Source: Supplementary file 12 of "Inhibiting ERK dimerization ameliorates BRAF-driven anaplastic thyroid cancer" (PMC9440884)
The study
The authors treat human anaplastic thyroid carcinoma cell lines carrying BRAF mutations (8505c, OCUT2) or RAS mutations (CAL62, HTH83) with DEL-22379, described as an ERK dimerization inhibitor, or with the MEK inhibitor U0126, and test ERK signalling and tumour-related cell behaviour.

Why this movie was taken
It is a representative movie of one condition in the wound-healing assay. A confluent monolayer was kept overnight in 0.2% BSA, given mitomycin C for 2 h to halt proliferation, scratched to make a cell-free gap, and filmed in 10% serum with vehicle (DMSO), DEL-22379 (1 or 2.5 µM) or U0126 (10 µM). The file is not labelled; file order suggests 8505c cells, but both cell line and treatment are unsure. Single greyscale panel, apparently transmitted light, no fluorescent marker. 49 frames; the paper gives about 20–24 h of recording, but no frame interval or scale is given.

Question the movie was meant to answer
How do the cells bordering the scratch behave over time in this condition, and does the cell-free area change?

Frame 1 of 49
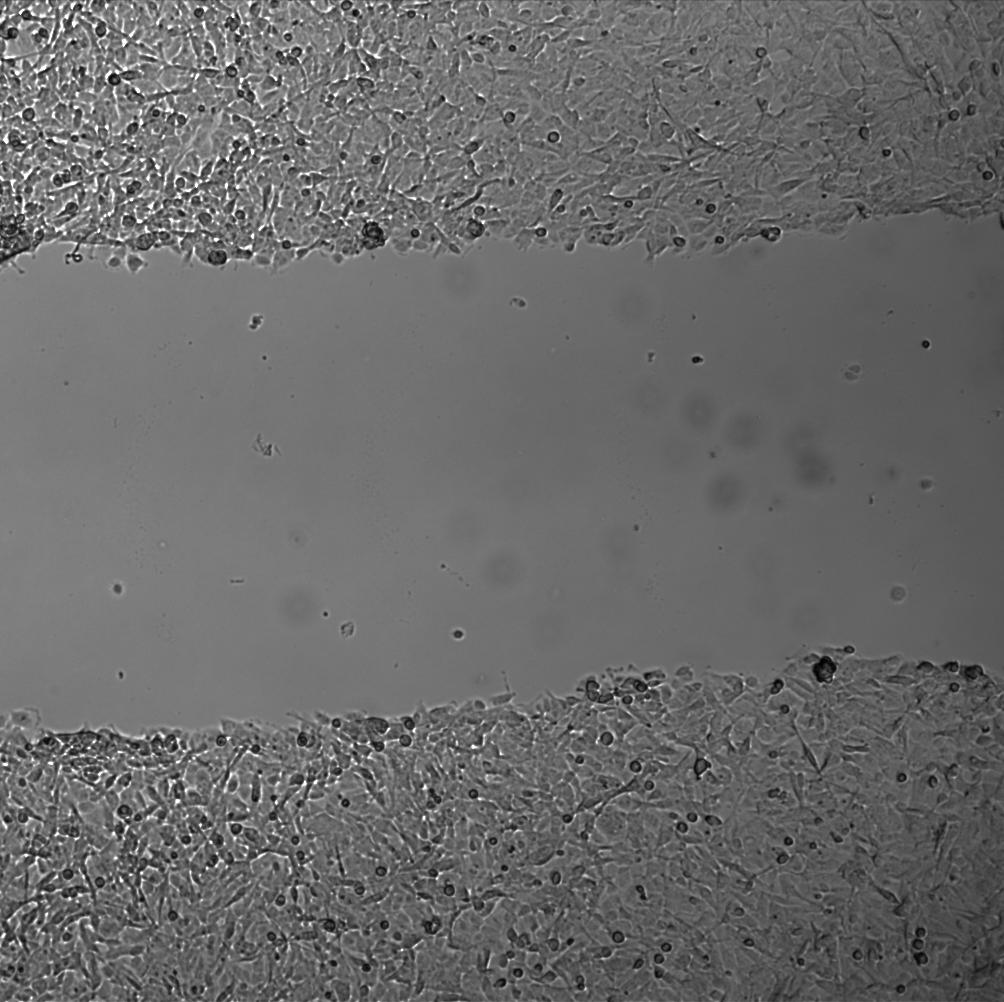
Two confluent sheets of human anaplastic thyroid carcinoma cells face each other across a strip that a scratch has just stripped bare. The cells are packed but mostly spindle-shaped or angular and lie in varied directions, as expected of a dedifferentiated carcinoma that has lost follicular epithelial order. In other wounded monolayers, losing neighbours frees border cells from contact restraint; they extend Rac- and Arp2/3-driven lamellipodia, grip the substrate through integrins and pull forward, with followers behind. ERK signalling, which mutant BRAF or RAS keeps high, commonly supports this by promoting adhesion turnover and protrusion, and serum adds further stimulus. Because mitomycin C blocks division, any closure should come mainly from migration and spreading, and the test is how far that proceeds under this unidentified treatment.

At this point the cells have barely responded. Both margins are still fairly straight, and the gap holds only scattered debris and a few loose, rounded cells. Clumps and folded rims along the edges are probably cells rolled back by the scratch. A few border cells already push short, pale, flattened protrusions onto the free surface, perhaps the first spreading. Rounded cells dot both sheets; they could be dying, loosely attached or arrested, and one frame cannot tell which.

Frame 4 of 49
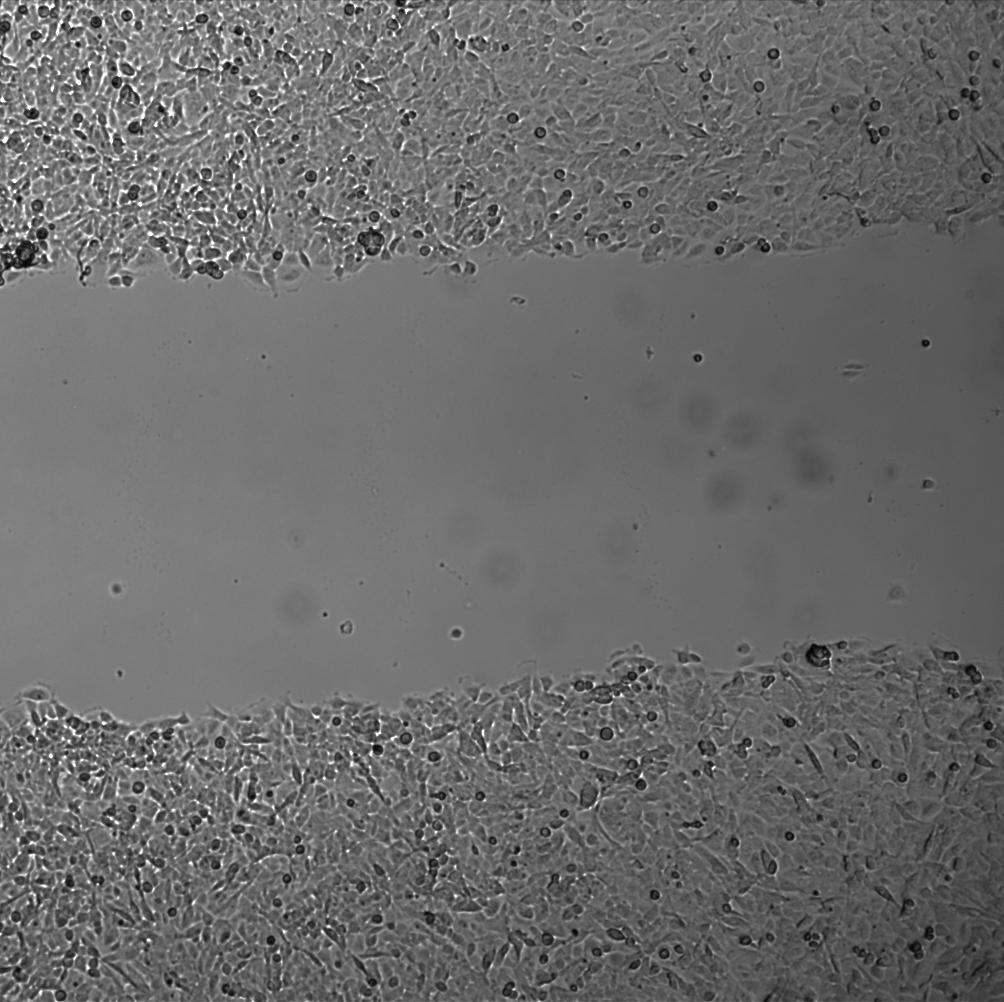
The border cells have begun active spreading, and both sheets have begun to advance. Each margin has gained roughly one cell length at most, unevenly, and the once fairly straight edges are now scalloped, with pale, thin fans and small pointed cells reaching into the gap. This fits actin-driven lamellipodia taking new integrin grip, although no marker shows either. The progress is gradual from frame to frame, and neither margin is seen to recoil first, so an abrupt elastic relaxation of the sheet is unlikely to explain it.

The folded rim on the lower sheet has partly flattened into separate cells, while the dark clump at the upper sheet's far corner has become more compact and another on the lower edge has shifted slightly toward the gap, probably carried by the cells beneath. Cells deeper in both sheets also change shape and position, so motility is not confined to the border. Most of the gap is still empty; whatever the treatment, it has not prevented this early spreading.

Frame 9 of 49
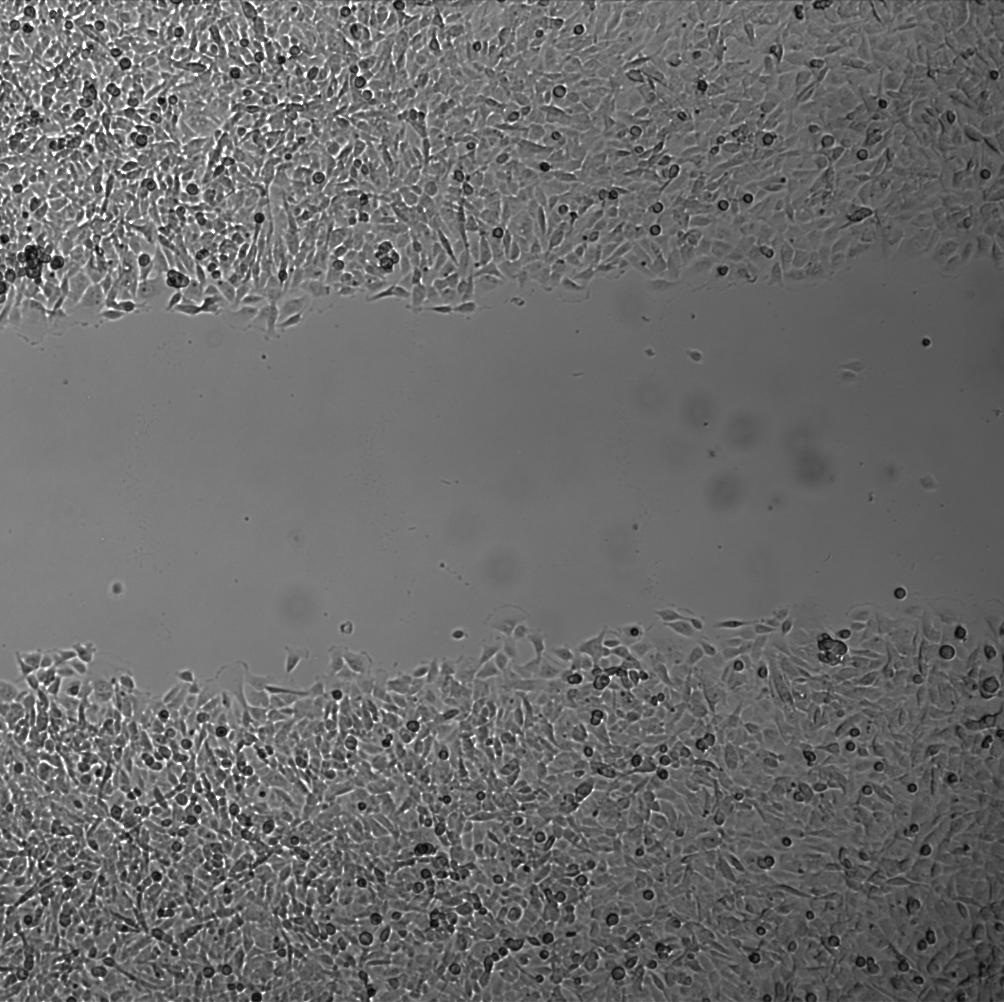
Both carcinoma sheets are now migrating steadily into the wound, having moved beyond simple edge spreading: each margin has gained a further one to two cell lengths and the gap has narrowed by roughly a fifth since the last note. On the upper side, border cells spread a broad, thin, ragged-edged lamella near the dark clump, while farther along, spindle cells behind the front line up toward the gap. That alignment suggests followers are polarizing and moving too, perhaps through traction from leaders or simply because space has opened ahead.

The lower margin is looser: several border cells stand almost separate, some behind wide fans, so cohesion is probably weak, as expected of dedifferentiated carcinoma. The larger clump on the upper edge loosens into distinct rounded cells, and one loose rounded cell in the gap appears to flatten, so not every rounded cell is dead. The condition clearly permits migration, though without a control, partial slowing cannot be excluded.

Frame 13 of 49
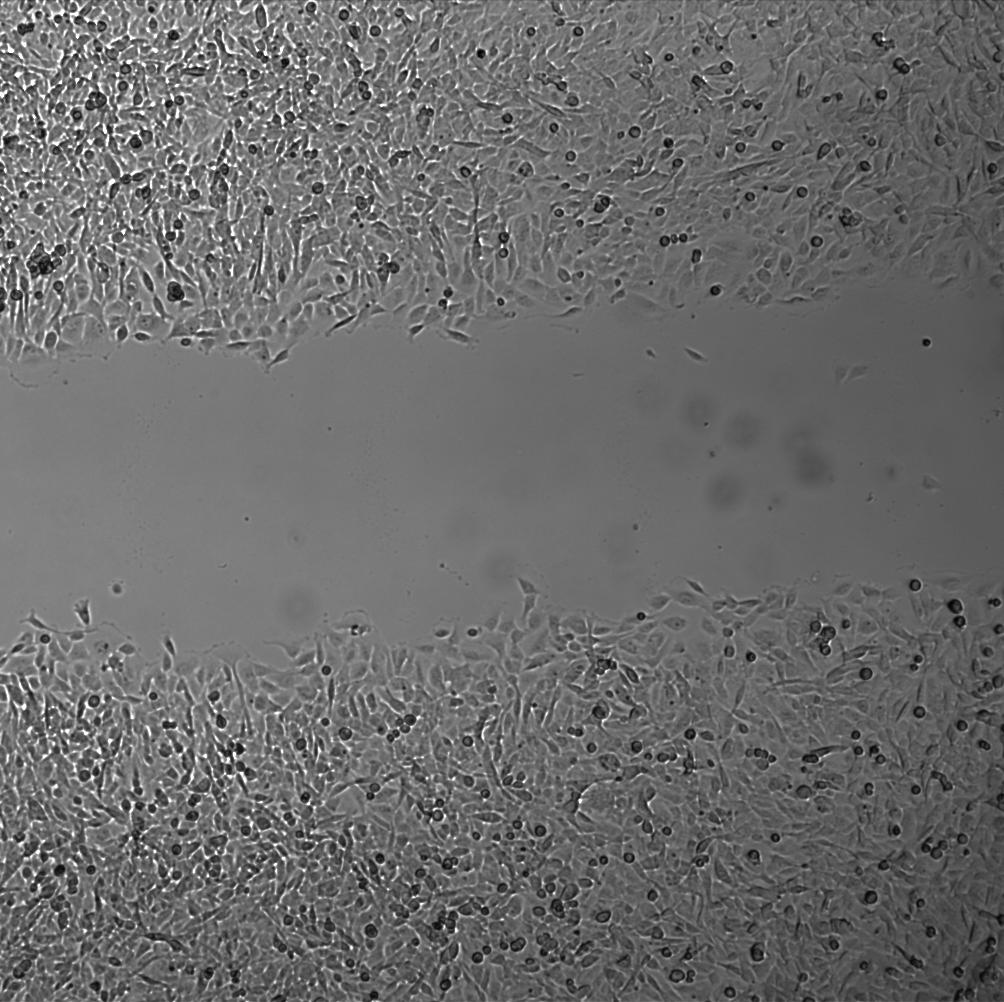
Both sheets keep advancing at a fairly even pace, each gaining about one more cell length, so the gap has narrowed by roughly a sixth since the last note. Just behind both fronts the cells have become larger, flatter and less crowded, while spindle cells farther back lie mainly toward the wound. Spreading and forward movement by followers therefore probably both feed closure.

The upper sheet stays mostly continuous behind broad lamellae. The dark clump there moves much less than the border, so cells are probably passing beneath or around it. On the lower margin, individual cells project as narrow points, some nearly detached, a looser form of advance consistent with weak cell-cell adhesion.

Loose cells in the gap also respond: one has elongated into a spindle, and a neighbouring pair has pivoted from lying stacked to lying end to end while still touching. They polarize without an adjoining sheet, so motility does not depend only on pulling by neighbours. Another cell stays round and in place, perhaps dead or poorly attached.

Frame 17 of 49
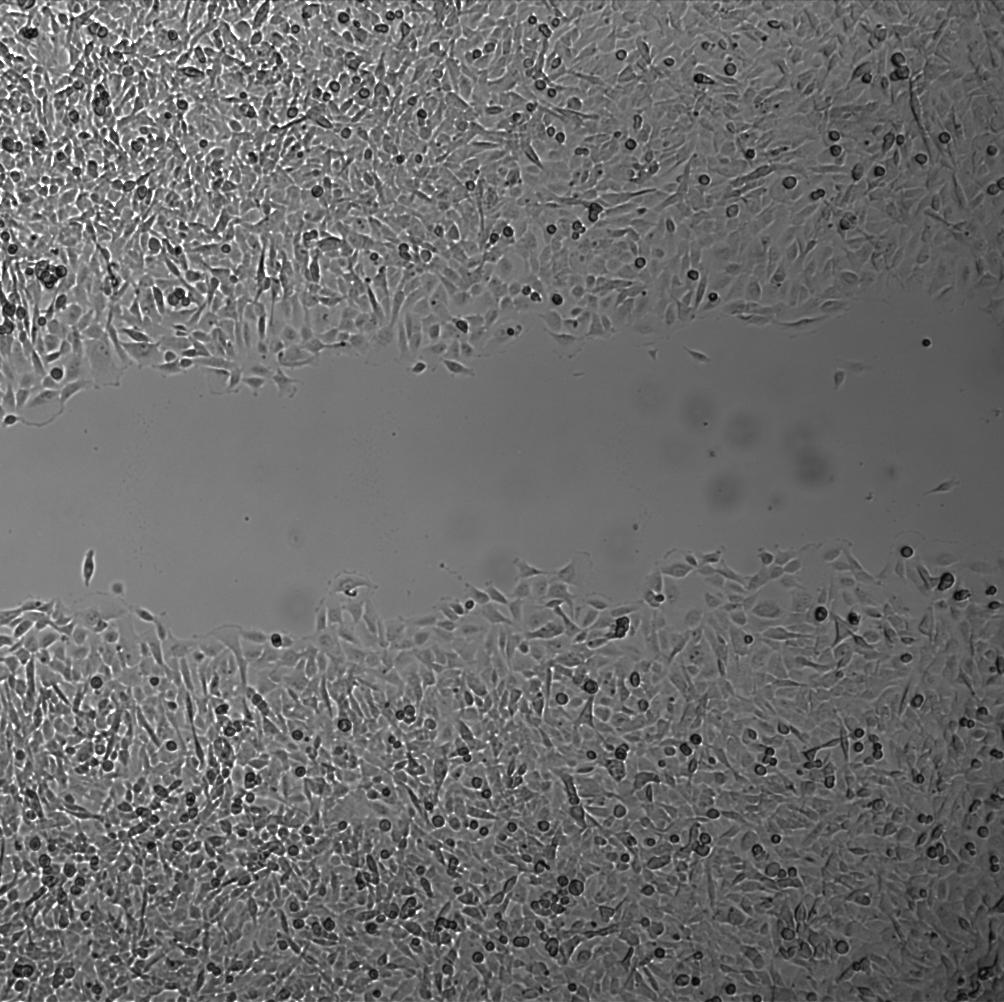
Both carcinoma sheets keep migrating without an obvious slowdown, and the gap has narrowed by roughly another fifth to a quarter. Advance is uneven: the lower sheet moves forward behind broad fans along much of its margin, while one stretch between leading groups lags. Near the dark clump, some upper border cells first lie along the margin, then extend protrusions into the gap. This fits a front that repeatedly chooses new leaders rather than keeping fixed ones.

On the lower margin, a fan-shaped border cell rounds up, then elongates as a detached spindle pointing across the gap. No division is seen; it probably released its rear and neighbour contacts before respreading, so this rounding was reversible and supports weak cohesion.

Among the loose cells, another has become spindle-shaped, yet most have moved little while the margins approached. They can polarize alone, but polarity does not ensure persistent travel; sheet cells may gain direction from crowding behind and free space ahead.

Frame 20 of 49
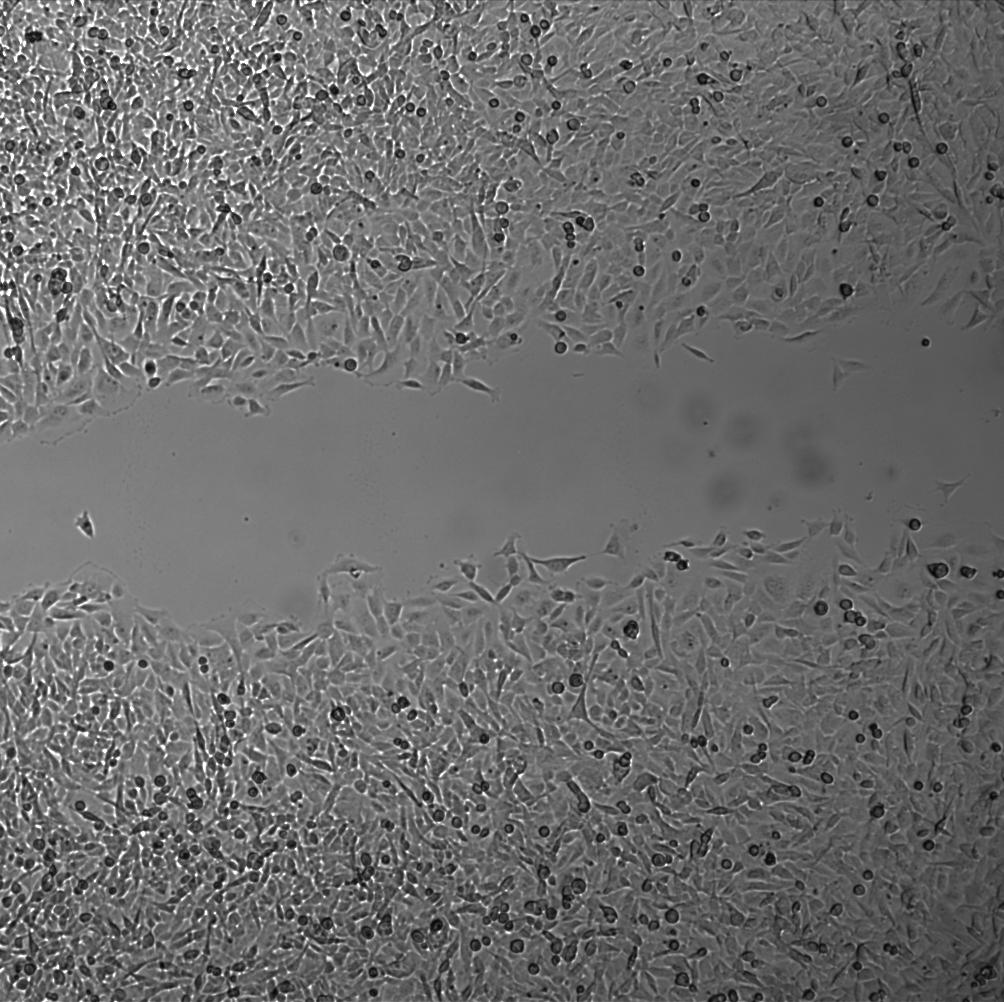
Both carcinoma sheets keep migrating, narrowing the gap by roughly another eighth to a sixth. The gain is uneven along the wound: largest at the two ends and opposite a fan-fronted group in the middle of the lower sheet, smallest beside the lower stretch that lags. At the end near the large dark clump, upper border cells advance behind a broad, continuous thin lamella while a lower group approaches from across the gap. The lagging cells still protrude, probably without making much net progress.

Farther along the lower margin, several cells reach out as isolated spindles or fans, one stretched along the edge rather than across it; weak contacts may let cells turn aside. An upper border pair partly rounds and then flattens again, another reversible loss of spreading. Just behind the lower front a different sequence begins: a large round cell appears where cells were spread, and one frame later a close, dark pair lies there. Division escaping mitomycin C is likely, though a cell breaking up would look similar at first.

One loose spindle cell becomes multipolar while moving steadily about one cell length away from the lower sheet. Sustained travel therefore does not require neighbours pushing or pulling, which weakens my earlier contrast with sheet cells. Other loose cells mainly branch or spread in place.

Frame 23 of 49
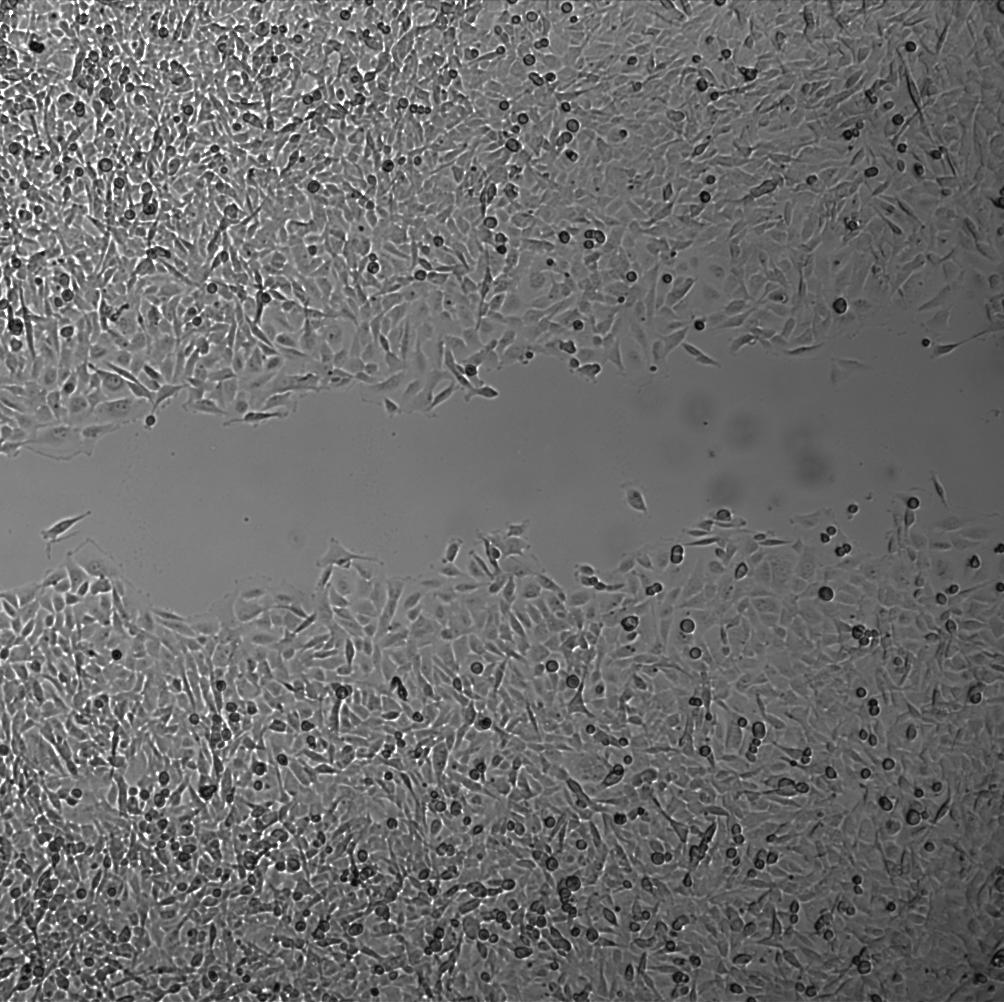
Both carcinoma sheets keep migrating, narrowing the gap by roughly a sixth along most of its length and by about a third between the opposing lamellae near the dark clump. The lagging lower stretch is partly catching up: its cells now spread a broad, thin lamella, so it was not permanently stalled, and leadership again shifts along the front.

A fan-shaped lower border cell breaks away, becomes compact and travels more than one cell length into the gap, while one upper border cell moves forward trailing a long tail, suggesting slow rear release. The loose cell that was leaving the lower sheet elongates again but gains no further distance across the gap, so its persistence was short-lived.

At the lower margin, more cells round up, and close pairs of smaller round cells appear, while the pair seen earlier stays together. This favours division escaping mitomycin C over loose cells meeting by chance, so a small contribution from proliferation cannot be excluded.

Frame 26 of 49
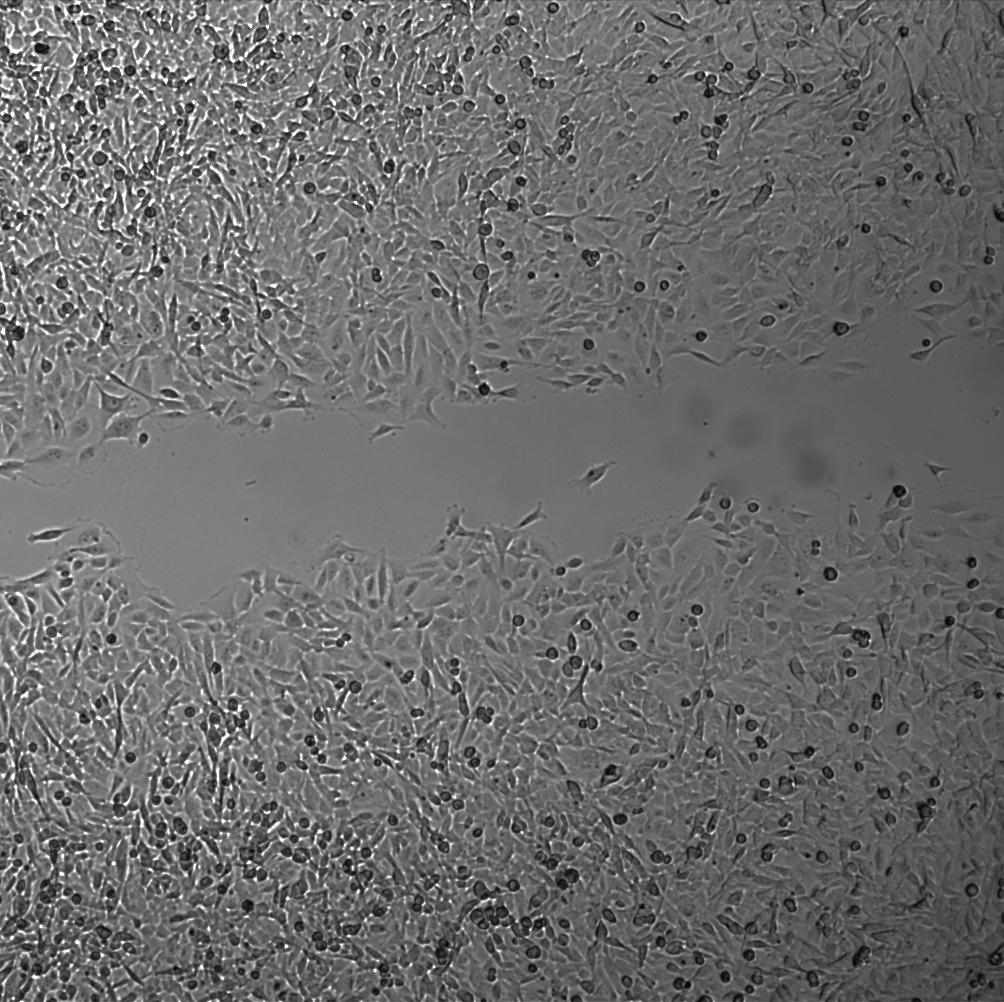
Both carcinoma sheets are still closing the wound by migration. The gap has narrowed by about a fifth overall, ranging from a tenth to a quarter along much of its length, but by about half at the end near the large dark clump, where opposing lamellae are now little more than a cell length apart. The loose spindle cell there gains no distance across the gap and is instead being reached by the lower sheet, so the collective front outpaces this isolated cell. The lagging lower stretch again gains little, so its catch-up was only partial.

Along the middle of the lower margin, a star-shaped leader hardly advances while followers fill in behind it; nearby, one cell reaches out as a narrow spindle. On the upper side, a new fan-shaped cell forms beside an advancing small leader. Behind the lower front, the first close pair is replaced by spread cells, as expected if daughters flatten after division and unlike fragments of a dying cell.

The cell that broke from the lower sheet rounds up, then re-elongates, moving more than one cell length, mostly along the gap rather than across it. It probably loosened its adhesions and repolarized.

